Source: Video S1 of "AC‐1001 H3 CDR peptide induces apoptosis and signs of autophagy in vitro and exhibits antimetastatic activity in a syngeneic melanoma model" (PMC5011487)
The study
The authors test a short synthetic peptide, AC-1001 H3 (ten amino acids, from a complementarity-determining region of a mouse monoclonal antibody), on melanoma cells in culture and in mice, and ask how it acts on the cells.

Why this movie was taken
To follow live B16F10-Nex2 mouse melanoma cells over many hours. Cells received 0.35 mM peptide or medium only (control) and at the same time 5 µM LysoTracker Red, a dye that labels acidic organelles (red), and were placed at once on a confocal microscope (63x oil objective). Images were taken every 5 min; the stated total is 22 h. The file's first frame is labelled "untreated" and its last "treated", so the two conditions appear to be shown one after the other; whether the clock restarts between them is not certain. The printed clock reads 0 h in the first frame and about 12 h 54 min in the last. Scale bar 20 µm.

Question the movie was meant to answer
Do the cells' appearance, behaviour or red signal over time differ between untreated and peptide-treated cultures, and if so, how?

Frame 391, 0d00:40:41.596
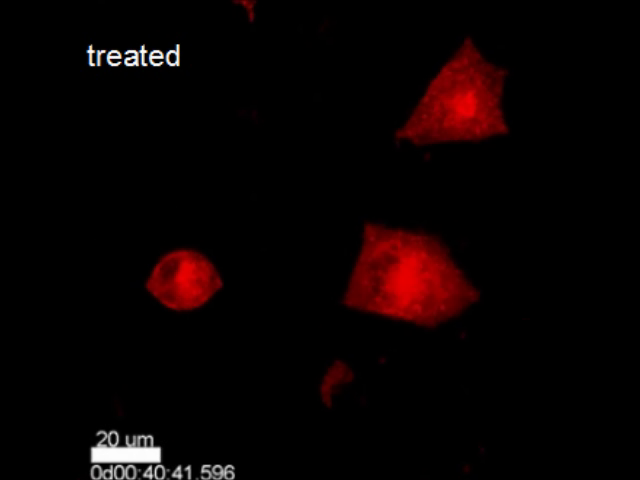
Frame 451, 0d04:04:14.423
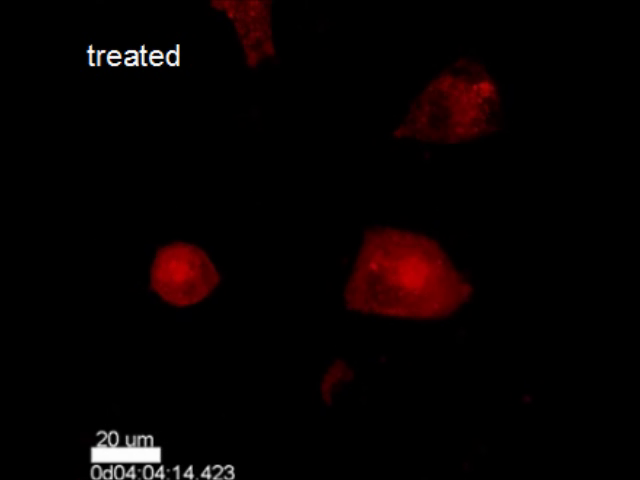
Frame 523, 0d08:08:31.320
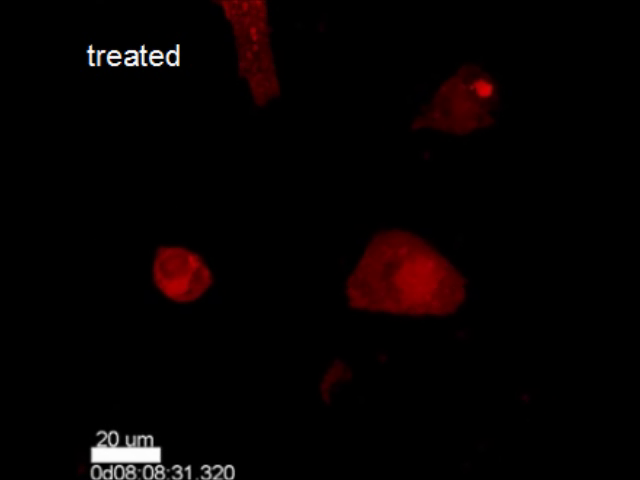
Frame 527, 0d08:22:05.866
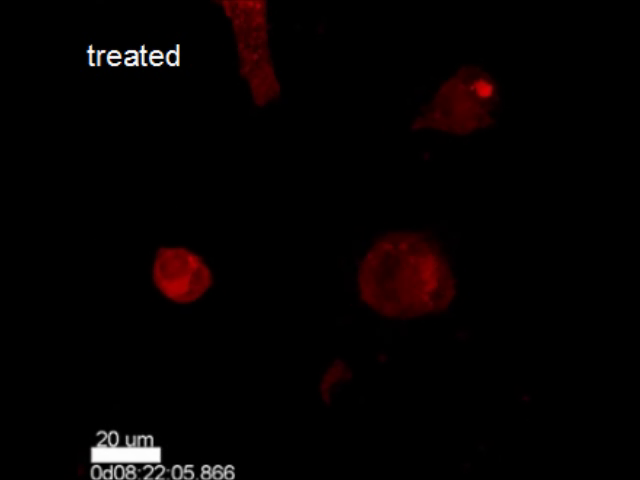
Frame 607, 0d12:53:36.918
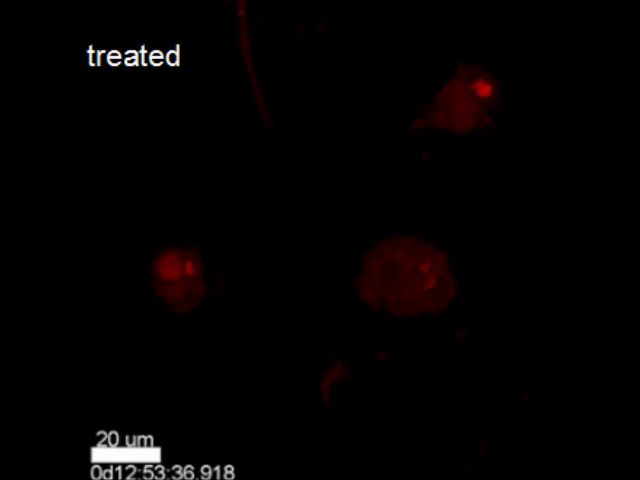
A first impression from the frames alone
One dye-dense mass persists for about 8 h in a cell that looks dead. Seen: after the abrupt dye loss, LysoTracker concentrates into a single bright flank body by about 4 h 45 min. It stays in the same place to the end while the rest of the cell is dim and its outline nearly fixed. Known: trapping of this weak base in vesicles normally needs a proton gradient maintained by ATP-driven pumping. Inference: the body may be condensed material or aggregated pigment, membrane or peptide binding dye without acidity, or a sealed acidic compartment outlasting the cell. B16-family cells can make melanin, so melanosome-related material is also possible. LysoTracker retention therefore may not mean living, acidic lysosomes here.

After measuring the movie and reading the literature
A bright dye clump outlasts a collapsed cell
In one of three peptide-treated melanoma cells that collapsed, one clump of the red "acid" dye about 3.5 micrometres wide brightened after the rest of the cell dimmed and then stayed fixed for about 8 hours, but whether the clump is acidic, and whether the peptide causes it, was not tested.

What cannot be tested comes first. The movie has no marker of pH, membrane integrity, organelle identity or pigment, and no untreated cell dies in it. Nothing here shows that the peptide causes the behaviour, or that the clump is acidic or not.

What is seen is sound, in 1 of 3 collapsing treated cells. The top cell's interior signal nearly halves between successive images (161 to 91), while debris and a neighbouring cell stay level. Over the next three images a flank body rises from 137 to 224, its corrected signal from 25.9k to 45.7k and its width from 2.6 to 3.5 um. It then hardly moves for about 8 h (SD about 0.07 um). Its pattern after four images correlates at 0.991-0.998, like debris (0.979-0.996), against at most 0.881 in 92 untreated comparisons; the same site before collapse gave 0.852-0.966.

Two details alter the first reading. The body is not new: granules occupy that flank before collapse. And the cell keeps shrinking while the body brightens, 5362 to 4138 pixels. Loss elsewhere exceeds the gain in the body, so compaction and redistribution suffice, though a focal or thickness effect may contribute.

The other cells agree only in part. The middle cell leaves an irregular remnant that rises slightly, 122 to 139, then fades faster than debris. The left cell's remnant does not brighten and is followed for only half an hour.

Fading does not settle acidity. The body core fades at 0.041 per hour, slower than debris at 0.056, while its integral, 0.054, matches. Slower fading counts against a purely debris-like object. Debris is red throughout, so red is not proof of life. My best account, about 55%, is a compacted lysosomal, autophagic or pigment-related cluster left in the corpse; a sealed acidic compartment has about 20%. Death is inferred; the paper's annexin V/PI data show it in the cultures, not in these cells.

The paper prints the body in Fig 10 without comment and reads higher whole-cell LysoTracker intensity as acidity. The nearest paper opened, PMC10611922, shows organelles kept in pyroptotic corpses after cytosolic dye is lost; LysoTracker Red usually disappears after neutralisation or fixation. What remains new is one body brightening after collapse and lasting hours, in a single cell. This is a modest caution: LysoTracker intensity after a cell collapses should not by itself be read as acidity.

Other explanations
1. Sealed, still-acidic compartment that takes up dye freed from the cytoplasm. For: rapid rise within about 0.45 h, slower fading than debris. Against: no exchange or movement for 8 h; but a stable gradient plus bleaching would look the same. About 20%.
2. Dye bound to peptide/actin aggregate, melanin or dye precipitate. For: high peptide and dye doses; in Fig 9C peptide-nanoparticle clusters sit on peripheral actin. Against: that is a nanoparticle conjugate in a spread cell, and the precursors here look like ordinary vesicles; pigment not imaged. About 15%.
3. Geometry only (contraction brings the cluster into the focal plane or thickens it). For: brightening coincides with 5362 to 4138 px shrinkage. Against: the dim interior stays at 75-80 while the body rises 54% from frame 455 to 463. About 8% as the sole cause; it may contribute.
4. Cell alive but quiescent. Against: frozen pattern, dye loss. No viability dye. About 2%.
5. Video or display artefact: ruled out by steady debris and neighbours at the collapse and slow change between distinct images.

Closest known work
PMC10611922 (passages opened), nearest: pyroptotic macrophages lose cytosolic dye yet keep organelles (LAMP-1 not released within 3 h; MitoTracker retained). Left as new here: one LysoTracker body that brightens after collapse and lasts about 8 h, in 1 of 3 cells.
PMC5011487 (source, passages and figures opened): same cells; body visible in Fig 10, not discussed.
PMC7254985 (passages opened): LysoTracker Red fades after chloroquine, disappears after fixation and bleaches; no dying cells followed.
PMC4341211 (passages opened): limits of LysoTracker in long labelling; no corpse retention in the passages read.
PMC12875121 (passages opened): gasdermin damages lysosomes in liver, no LysoTracker. PMC10657445 (opened, no match).
Searches cover titles and abstracts only and gave no direct match.

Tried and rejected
My first draft said the body fades about as fast as debris. Withdrawn: the core fades significantly slower, only the integral matches, and the middle-cell remnant fades faster. Fade rate cannot decide acidity either way.
My first draft treated all three remnants as repeats. Narrowed to 1 of 3 for the full behaviour.
The high patch correlation partly reflects a bright blob on dark ground: inside the body alone it is 0.93-0.99, and the same site scored 0.85-0.97 before collapse, so it separates cleanly from untreated cells but less from the early treated cell.
Display, focus, drift: rejected. Saturation: no body pixel reached 250 in the images printed (printout cut off near 10 h), but the decoded ceiling may be near 247. Uptake from medium: not needed but not excluded. Left-cell values before about 9.9 h hit the search-box edge and were not used.

